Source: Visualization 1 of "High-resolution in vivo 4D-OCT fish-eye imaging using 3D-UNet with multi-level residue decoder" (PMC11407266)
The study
The authors build an optical coherence tomography (OCT) system that scans a sparsely sampled volume quickly, then enlarges it with a neural network trained on motion-free ex vivo fish eyes. They test it on living eyes.

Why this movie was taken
To compare two ways of imaging the eye of a live goldfish (body about 40 mm), mildly anaesthetised with 0.01% Tricaine and held in water by a soft sponge, right eye up. Top row: conventional full-sampling OCT, labelled 1 volume (C-scan) per second, shown 5X accelerated. Bottom row: fast undersampled OCT enlarged by the network (3D-UNet+MRD+FP16), labelled 10 volumes per second. Each row has two renderings, presumably top view (left) and side view (right). Right: ordinary camera video of the fish, for reference. OCT panels are greyscale, brightness being OCT signal; there is no dye or fluorescent marker. The stated undersampled volume is 3.6 × 7 × 7 mm (first value is depth). No clock or scale bar; whether the panels are synchronised is not stated.

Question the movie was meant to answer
How does a living fish eye appear over time with each OCT method?

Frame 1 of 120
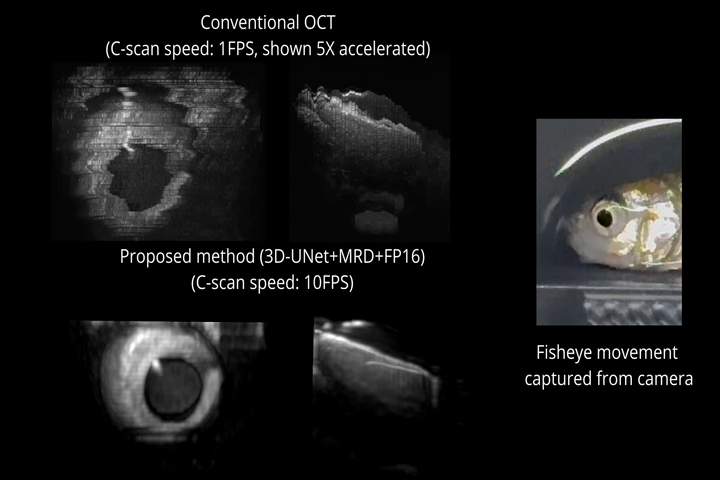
The system is the right eye of a living, mildly anaesthetised goldfish. Light enters through the clear cornea and passes the iris, whose opening, the pupil, exposes a nearly spherical lens that does most of the focusing under water. In teleosts generally, the lens is shifted rather than reshaped to focus, the pupil changes little in size, and six extraocular muscles rotate the globe. Tricaine blocks voltage-gated sodium channels mainly in nerve; in zebrafish it does not stop directly stimulated muscle from contracting (PMC4121177). A light dose therefore quiets movement commands without necessarily abolishing gaze movements or the gill pumping that rocks the head. The experiment asks whether the eye's anatomy can be captured before such movement distorts it.

The iris backscatters strongly, probably from guanine crystals in its iridophores, which make the zebrafish iris reflective (PMC6097150), and forms a bright ring; the transparent lens and fluids leave the pupil dark. In the slow scan, the pupil margin and the sloping tissue surface are serrated, which suggests that the eye or whole head shifted while successive lines were acquired. The fast reconstruction shows a nearly round pupil, as does the camera, so the jagged margin is not the iris's real shape. The network, trained on still eyes, may add some smoothness. One frame cannot separate eye rotation from breathing or body drift.

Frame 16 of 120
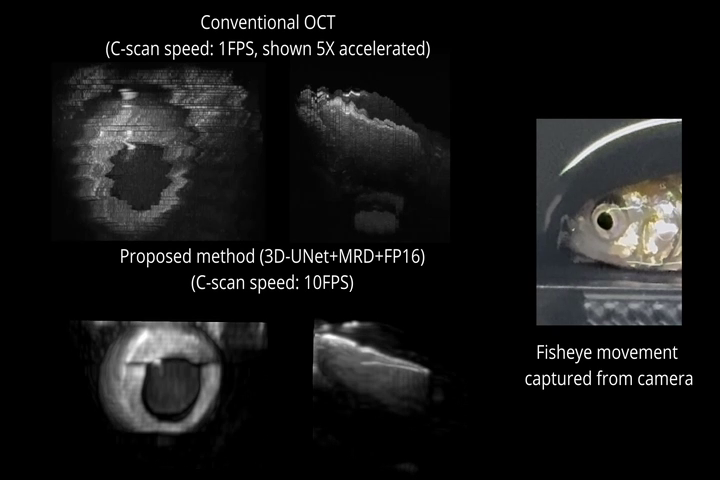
The goldfish is still ventilating its gills under light anaesthesia. On camera the mouth extends and opens, draws back, then extends again, consistent with buccal pumping: jaw and gill-cover muscles alternately expand and compress the mouth and gill chambers to drive water over the gills. The eye bobs slightly with each stroke, so breathing does move the head.

In the fast reconstruction, the iris and pupil keep their size, but straight breaks cut across them at changing levels, separated by a nearly intact, round view. The current break flattens the upper pupil margin. The eye was therefore probably displaced partway through a scan, rather than the iris deforming, so even the fast method does not always give the round pupil described earlier.

The slow scan's pupil margin has many regular teeth: its lines swing sideways about eight times per volume, nominally one second. One mouth stroke takes about three to four fast volumes, nominally 0.3–0.4 s, so only two or three breaths would fit in that second. If the labels and camera share one time scale, something faster than a whole breath also shakes the eye, such as a tremor, brief extraocular-muscle twitches or mechanical vibration. Uncertain synchrony prevents matching each break to a mouth movement.

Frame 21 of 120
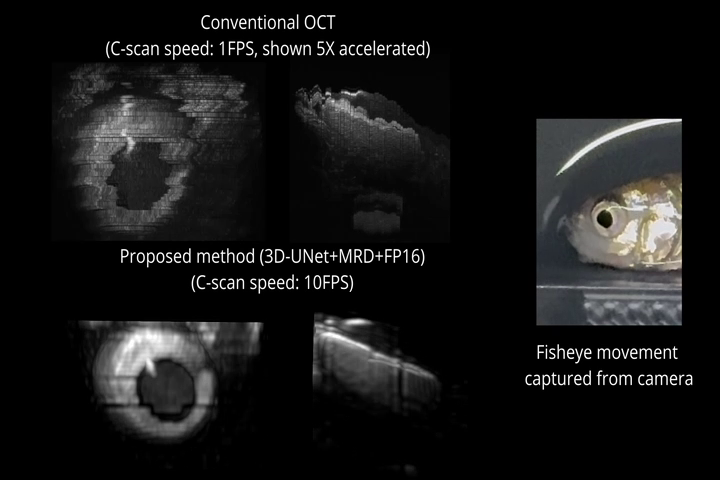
The goldfish is finishing one stroke of its buccal pump, and its eye moves slightly with the head. On camera the extended mouth draws back to a blunt snout, which fits the jaw muscles compressing the mouth to push water over the gills.

The fast reconstruction passes through three different views. The break at the upper pupil margin gives way to a rounder pupil with smaller breaks in the iris, then to a step across the lower margin. A break that changes level is unlikely to be a fixed scanning seam, and it suggests that the eye kept moving across successive volumes. The side view breaks too, so some displacement is probably along depth. Pupil size barely changes, so there is no sign of iris contraction.

The slow scan refreshes with broader-looking steps, but its lines still swing sideways about eight times in the volume, so the fast rhythm behind the teeth has not slowed to the pace of breathing. A tremor or a vibration remains possible, as do small eye rotations.

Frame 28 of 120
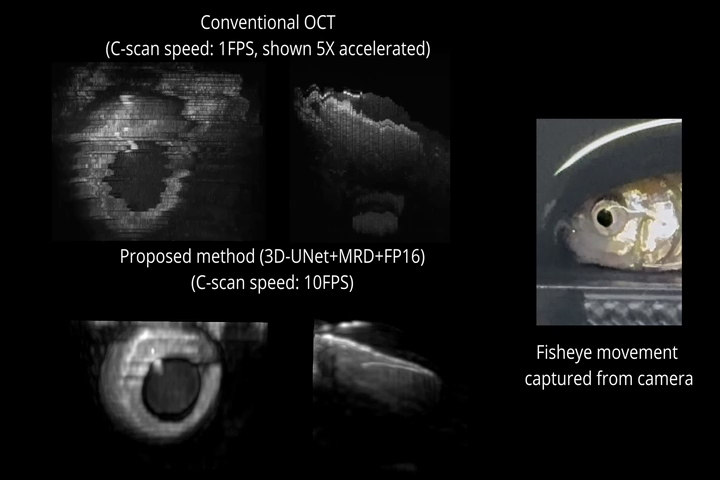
The goldfish passes through the open phase of another buccal stroke, so light anaesthesia has not stopped its breathing rhythm. On camera the blunt mouth extends forward, is widest just before this frame and is now starting to draw back with a rounded tip. The pupil hardly moves within the eye, which favours small displacements of the head over large gaze movements.

In the fast reconstruction, the deep step across the lower pupil margin disappears, a smaller notch follows, and the current volume shows a nearly round pupil with residual breaks in the upper iris. The side view's slope also loses its deep gaps. The iris probably passed through the beam during a quieter moment; the pupil's size is essentially unchanged, so muscle-driven constriction need not explain the recovery.

The slow scan still gives the pupil a toothed, narrowed outline, probably because movement continued throughout its longer acquisition. About seven sideways swings fit in this volume, again more than the two or three breaths expected in one nominal second.

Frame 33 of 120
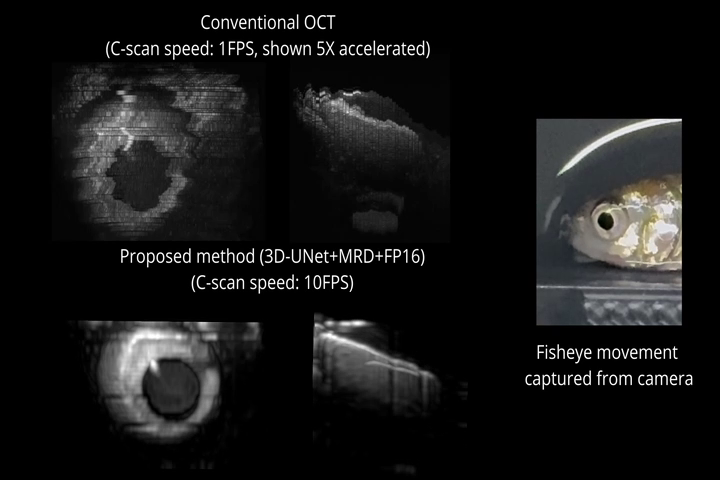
The goldfish keeps ventilating under light anaesthesia, and the quiet moment lasts only about one fast volume. The next volume cuts the lower pupil margin flat, with the iris below it offset sideways; the one after shows a nearly round pupil again, with smaller breaks left in the lower iris. The iris cannot plausibly lose and regain one straight edge that fast, so the eye was probably displaced just as the scan crossed that level.

The round pupil does not mean the eye is still: the side view now has several dark gaps through the sloping tissue, so some motion is probably along depth. On camera the snout becomes more pointed, the eye sits slightly lower and highlights over the gill cover change. This fits a breathing stroke that moves or slightly rolls the head, although a small eye rotation could add to it.

The slow scan redraws the same pupil as wider, with broader teeth, so its apparent narrowing was distortion rather than constriction.

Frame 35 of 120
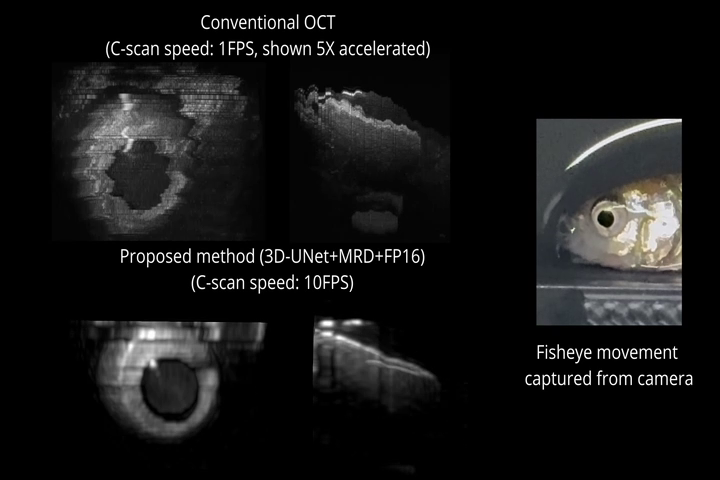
The goldfish's eye is briefly steadier as the scan crosses its lower half, while breathing continues. In the fast reconstruction, the lower iris closes into a smooth arc and the deep gaps in the outer part of the side view disappear. The remaining breaks now lie mainly in the upper iris and the tissue above it, with matching gaps in the upper end of the side view. The pupil keeps its size and moves only slightly, so the iris has not reshaped itself; the disturbance has probably fallen at a different point in the scan.

On camera the snout becomes rounder, a highlight appears beside the mouth and the eye rises slightly, reversing its earlier dip. This fits the head rocking back during a buccal stroke, though a small roll of the body would look similar.

The slow scan redraws the lower iris as a clearer ring, yet the pupil margin stays toothed, so motion still outpaces that acquisition.

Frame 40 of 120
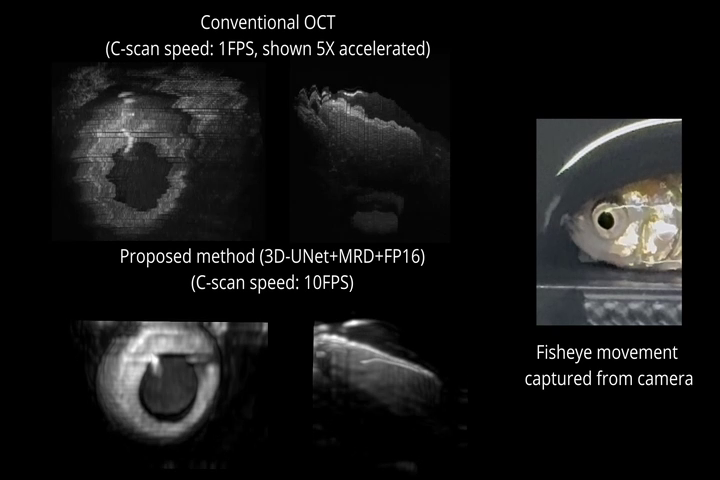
The goldfish's head keeps rocking with its breathing, and the steadiness of the lower iris lasts only one fast volume. In the fast reconstruction, the next volume smooths the upper iris but notches the lower pupil margin; the current one restores the lower margin and flattens the upper. The pupil's size holds throughout, so displacement probably recurs at different points in the scan while the iris keeps its shape.

In the side view, a second bright line under the surface almost merges with it in the notched volume, when iris and pupil are displaced to one side, and separates again now that they have moved back. The line has been visible since the first volume, so it is probably a real internal surface whose apparent separation changes as the eye shifts, rather than tissue recorded at a false depth by a break.

On camera the blunt snout becomes pointed and the eye dips slightly, consistent with another buccal stroke. The slow scan's redrawn side view has several wave-like peaks at its upper end, so the motion is rhythmic along depth too. About eight to eleven such waves fit in one volume, too many for one breath each if the stated rates and the camera share a time scale; a faster tremor or vibration fits better.

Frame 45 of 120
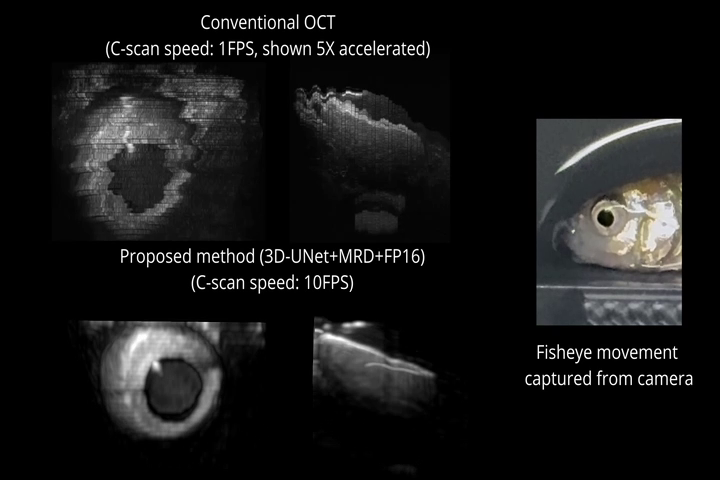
The goldfish has moved from a pointed, retracted snout into an extension stroke of its buccal pump: on camera a highlight appears at the mouth, the jaws push forward into a rounded tip, and the eye rises slightly. Such a stroke would expand the mouth to draw in water, rocking the head as it does.

In the fast reconstruction, the flattened upper pupil margin becomes rounder while the lowest iris is briefly cut flat. The current volume then shows a nearly round pupil, with small breaks left in the iris. Iris and pupil shift sideways together with little size change, which favours displacement of the eye as a unit over iris contraction.

The second line in the side view stays sharp although the pupil is now round, as expected of an internal surface that is there whether or not the scan is broken. It may be iris or the front of the lens.

The slow scan's wave-like peaks shrink to ripples but its pupil stays toothed, so the motion probably varies in strength without stopping.

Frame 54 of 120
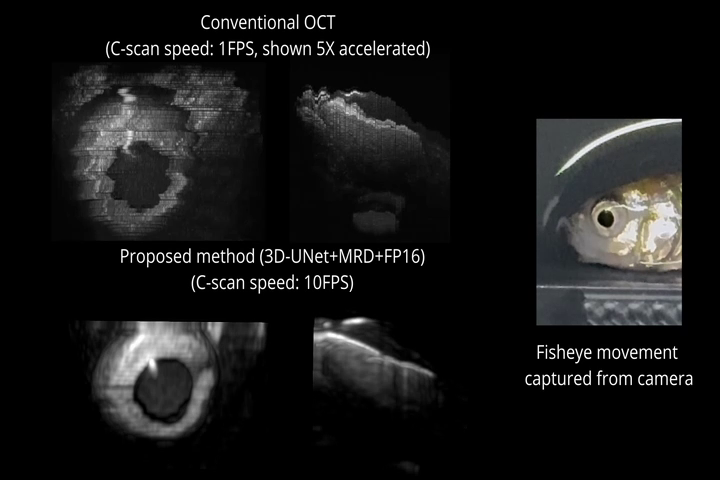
The goldfish completes roughly one more stroke of its buccal pump. On camera the extended mouth draws back, pushes forward again to a rounded tip and then returns to a blunt snout, as expected when the mouth chamber is expanded and compressed in turn. The stroke takes about nine movie frames, the time of three to four fast volumes.

Meanwhile the eye keeps shifting as a unit. In the fast reconstruction, a notch in the lower pupil margin gives way to a rounder pupil, then to flat upper and lower edges, and now to a scalloped lower edge. Iris and pupil also end up displaced sideways together, with pupil size nearly unchanged, which again argues against constriction.

Several scallops within one volume, nominally 0.1 s, suggest motion faster than a whole breath: probably a tremor, abrupt phases of the stroke or vibration.

The second line in the side view persists through several volumes but now almost merges with the surface, in the same volume in which the eye is displaced furthest. This fits a real internal surface seen from a shifted eye.

The slow panel has begun to repeat: its current volume is the one first shown around frame 6, so it adds no new evidence.

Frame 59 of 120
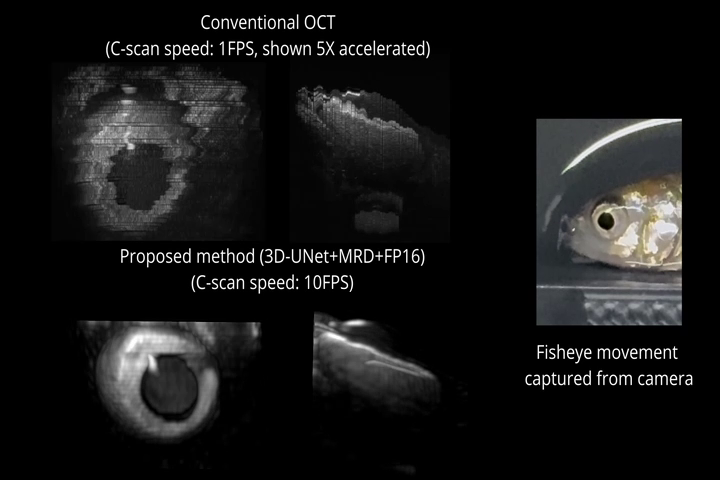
The goldfish's eye passes from a disturbed moment into a steadier one while the head keeps moving. In the fast reconstruction, the scalloped lower pupil margin is replaced by flat upper and lower edges, then by a nearly round pupil with one step left in the upper iris. Iris and pupil end slightly displaced together, and the pupil's size barely changes, so the eye probably moved as a unit again. The scallops lasted only one volume; a continuing fast tremor or vibration could still do this, because each scan catches it at a different phase.

The second line in the side view separates from the surface again with the flat-edged volume and stays sharp in the round one, as the eye moves back from its sideways displacement. This strengthens the case for a real internal surface, perhaps iris or front of the lens, that moves with the eye.

On camera, a highlight appears at the mouth and the eye dips slightly, consistent with another buccal stroke. The slow panel repeats a volume first shown around frame 11, so its taller pupil is not a new observation and cannot show dilation.

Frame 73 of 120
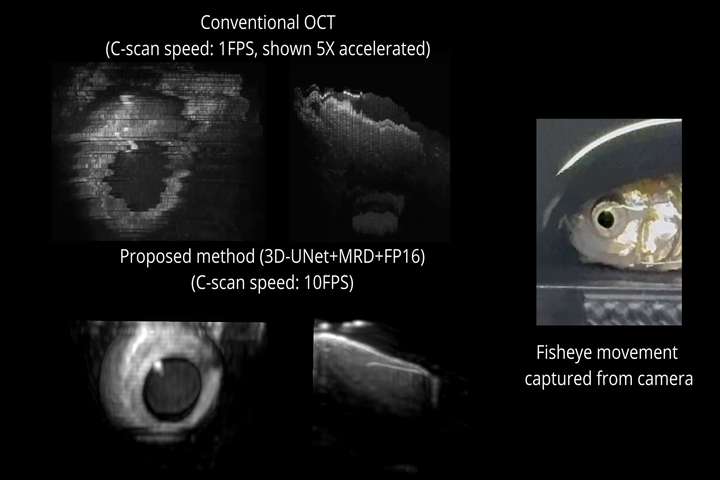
The pupil keeps a nearly round outline for its longest run of fast volumes so far, although breathing continues. In the fast reconstruction, the upper pupil margin is first cut flat, then the lower margin becomes scalloped with breaks across the iris. The pupil then stays nearly round in each successive volume, so quiet views are not limited to one volume. Its size barely changes, so the iris sphincter and dilator need not have acted. The eye is not fully still: one of these volumes still has breaks in the iris beside and below the pupil, and the lowest iris now ends in a flat, streaked edge, matched by an abrupt drop at the outer end of the side view's slope, suggesting displacement late in the scan.

On camera the mouth highlight comes and goes twice and the snout ends rounded and fuller, so about one and a half buccal strokes pass. If the panels are synchronised, breathing continues through views that look calm; motion that falls between or at the edges of the scanned iris would leave the pupil round without having stopped. The slow panel repeats a volume first shown around frame 25 and adds no new evidence of motion.

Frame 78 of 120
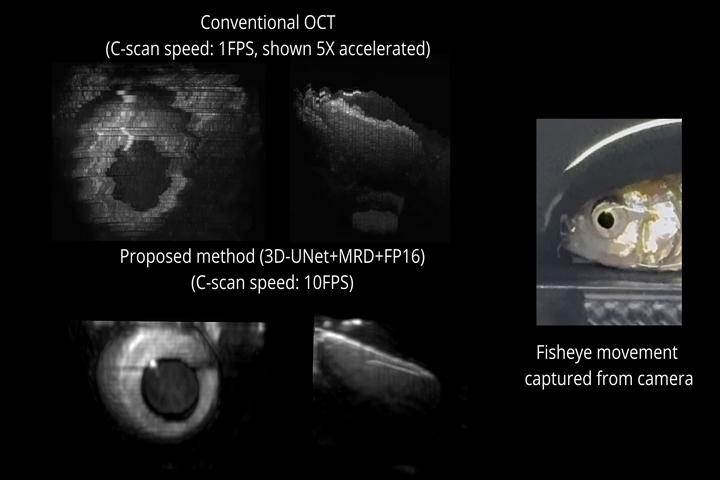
The calm run ends as the goldfish takes another breathing stroke, and its eye is probably displaced abruptly within about one fast volume before steadying. In the fast reconstruction, the round pupil is followed by one whose lower margin is cut flat, with the iris beneath it stepped sideways. The next volume restores the lower margin and a smooth lower iris, leaving a thin break level with the upper pupil edge. The pupil keeps its size, which again favours displacement over constriction.

On camera, a highlight appears at the mouth and the front of the snout becomes blunter while the eye hardly moves, consistent with jaw movement in a buccal stroke. Iris and pupil shift to one side in the disturbed volume and back in the steadier one. In the side view the second line lies closer to the surface and is fainter in the first and clear again in the second, as expected if it belongs to an internal surface of the moving eye.

The slow panel repeats a volume first shown around frame 30, so its shorter, broadly scalloped pupil is not new.

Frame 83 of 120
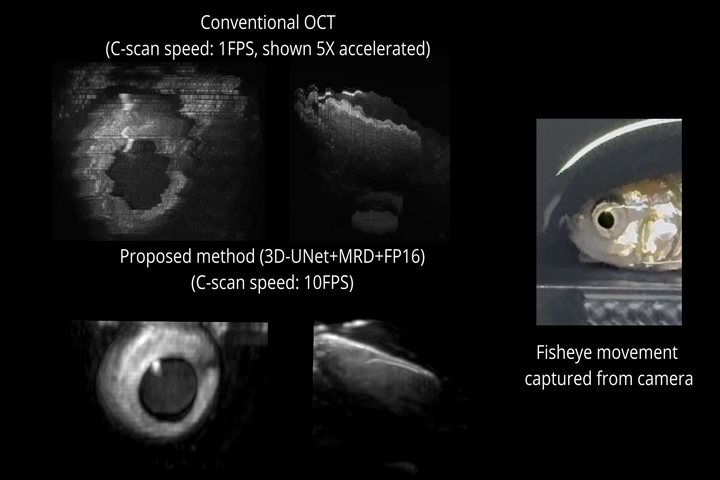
The goldfish's eye settles over this interval while its mouth keeps moving. In the fast reconstruction, the thin break level with the upper pupil edge gives way to a step in the iris to one side of the pupil, and the current volume shows a nearly continuous iris around a slightly slanted pupil. The pupil is almost the same size throughout, so displacement during the scan remains likelier than constriction. Its slant probably reflects smooth sideways movement during the scan, which would skew the outline without breaking it.

On camera the mouth highlight fades and the snout becomes rounder while the eye barely moves, consistent with the next phase of a buccal stroke. If the panels are synchronised, jaw movement need not break the image each time. A bright spot at the pupil margin, perhaps a corneal reflection, lengthens and shifts slightly relative to the pupil, so a small eye rotation remains possible.

The slow panel repeats a volume first shown around frame 35, so it says nothing about residual motion in this interval.

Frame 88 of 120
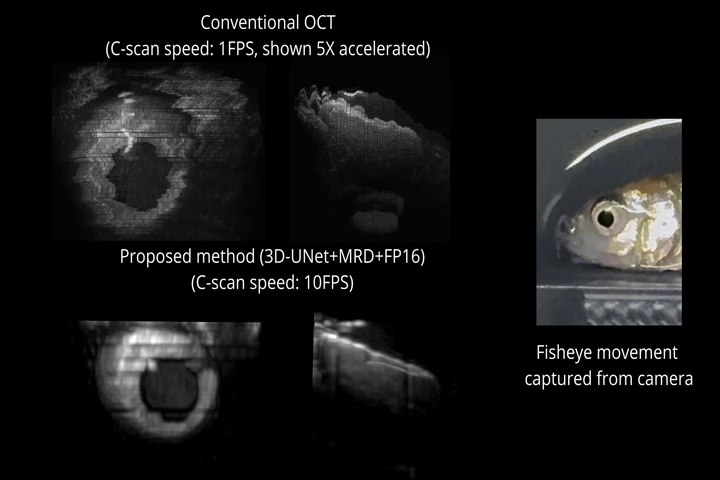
The goldfish's eye goes from calm back to repeated displacement as another buccal stroke opens the mouth. In the fast reconstruction, the smooth iris and slanted pupil give way to a volume with a flat upper pupil margin, a scalloped lower margin and a cut across the lowest iris. The next volume is more disturbed: several bands break the upper iris, and the lower pupil margin is flat with an offset notch. Breaks at so many levels within one scan suggest several quick shifts rather than one slow drift. The pupil's size barely changes, which again argues against constriction.

On camera, highlights appear at the mouth and the snout becomes blunter while the eye hardly moves, so the shifts are probably small or partly along depth. The side view's newly broken surface supports a depth component. The first breaks seem to precede the mouth highlight, but uncertain synchrony leaves cause and order open.

The second line persists through the disturbance, so breaks alone do not hide it. The slow panel repeats a volume first shown around frame 40, so its wave-like peaks are not a new sign of motion.

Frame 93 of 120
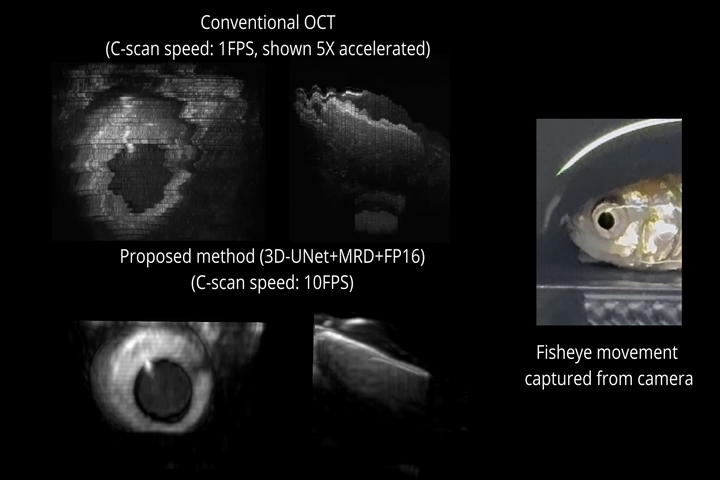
The goldfish's eye recovers in two stages from the burst of displacement as the buccal stroke moves on. In the fast reconstruction, the banded upper iris first becomes continuous while the upper pupil margin stays flat and the lower one scalloped; the next volume shows a round pupil in a smooth iris. Shifts that break the scan therefore became fewer. Pupil and iris end displaced sideways together at the same size, favouring displacement as a unit over constriction.

The side view's surface also becomes continuous, so abrupt motion along depth has probably eased. The second line now almost merges with the surface, as it did in earlier volumes with the eye displaced to this side. The lowest iris is again cut flat, with an abrupt outer drop in the side view. As in the earlier calm run, this may be a late jolt, but iris tissue leaving the recorded depth range is also possible.

On camera, the mouth highlights vanish and the snout draws back while the eye hardly moves, consistent with mouth compression. The slow panel repeats a volume first shown around frame 45 and adds no new evidence.

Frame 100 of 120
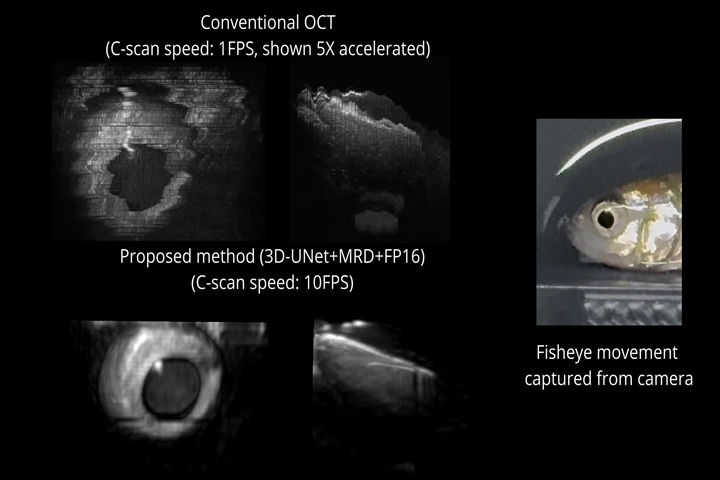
The goldfish's eye leaves its brief calm and is displaced again, then largely steadies as the mouth keeps working. In the fast reconstruction, the round pupil is followed by one with flat upper and lower margins and bands across the lowest iris. The next volume has a flat upper margin, a notch below and breaks in the iris beside the pupil; the current one is nearly round but slightly slanted, with a thin break at the lower pupil edge. Iris and pupil shift sideways together, and pupil size barely changes, so repeated small displacements again fit better than constriction.

The lowest iris, cut flat before, reappears first as bands and then as a rounded edge. The cut was therefore temporary, from a late jolt or tissue briefly leaving the recorded depth range.

On camera, a highlight appears at the mouth and vanishes, and the snout ends rounder while the eye hardly moves, consistent with another buccal stroke. The slow panel is starting its set of volumes a third time and repeats the one from frame 1, so it adds no new evidence.

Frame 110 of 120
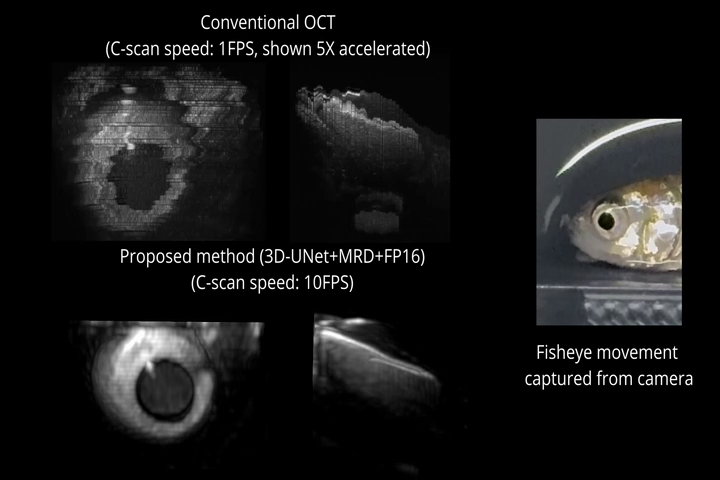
The goldfish's eye goes through another run of small displacements and then settles, while breathing continues. In the fast reconstruction, the lower pupil margin is first cut flat with a step in the iris beside it. The next two volumes carry an offset notch below the pupil, the second with a flat upper edge as well. The current volume shows a round pupil in a continuous iris, shifted sideways as a whole. Pupil size barely changes, so the breaks again fit shifts during scanning better than constriction. In the side view, the dark gaps at the outer end close, which suggests that abrupt motion along depth has eased too.

The bright spot at the pupil margin lengthens and stays long in the round volume. If it is a corneal reflection, the cornea has probably tilted slightly, through eye rotation or head roll.

On camera, mouth highlights come and go as the snout changes shape, consistent with a buccal stroke. The slow panel repeats volumes first shown around frames 6 and 11, so its more regular oval pupil does not show that the eye is steadier now.

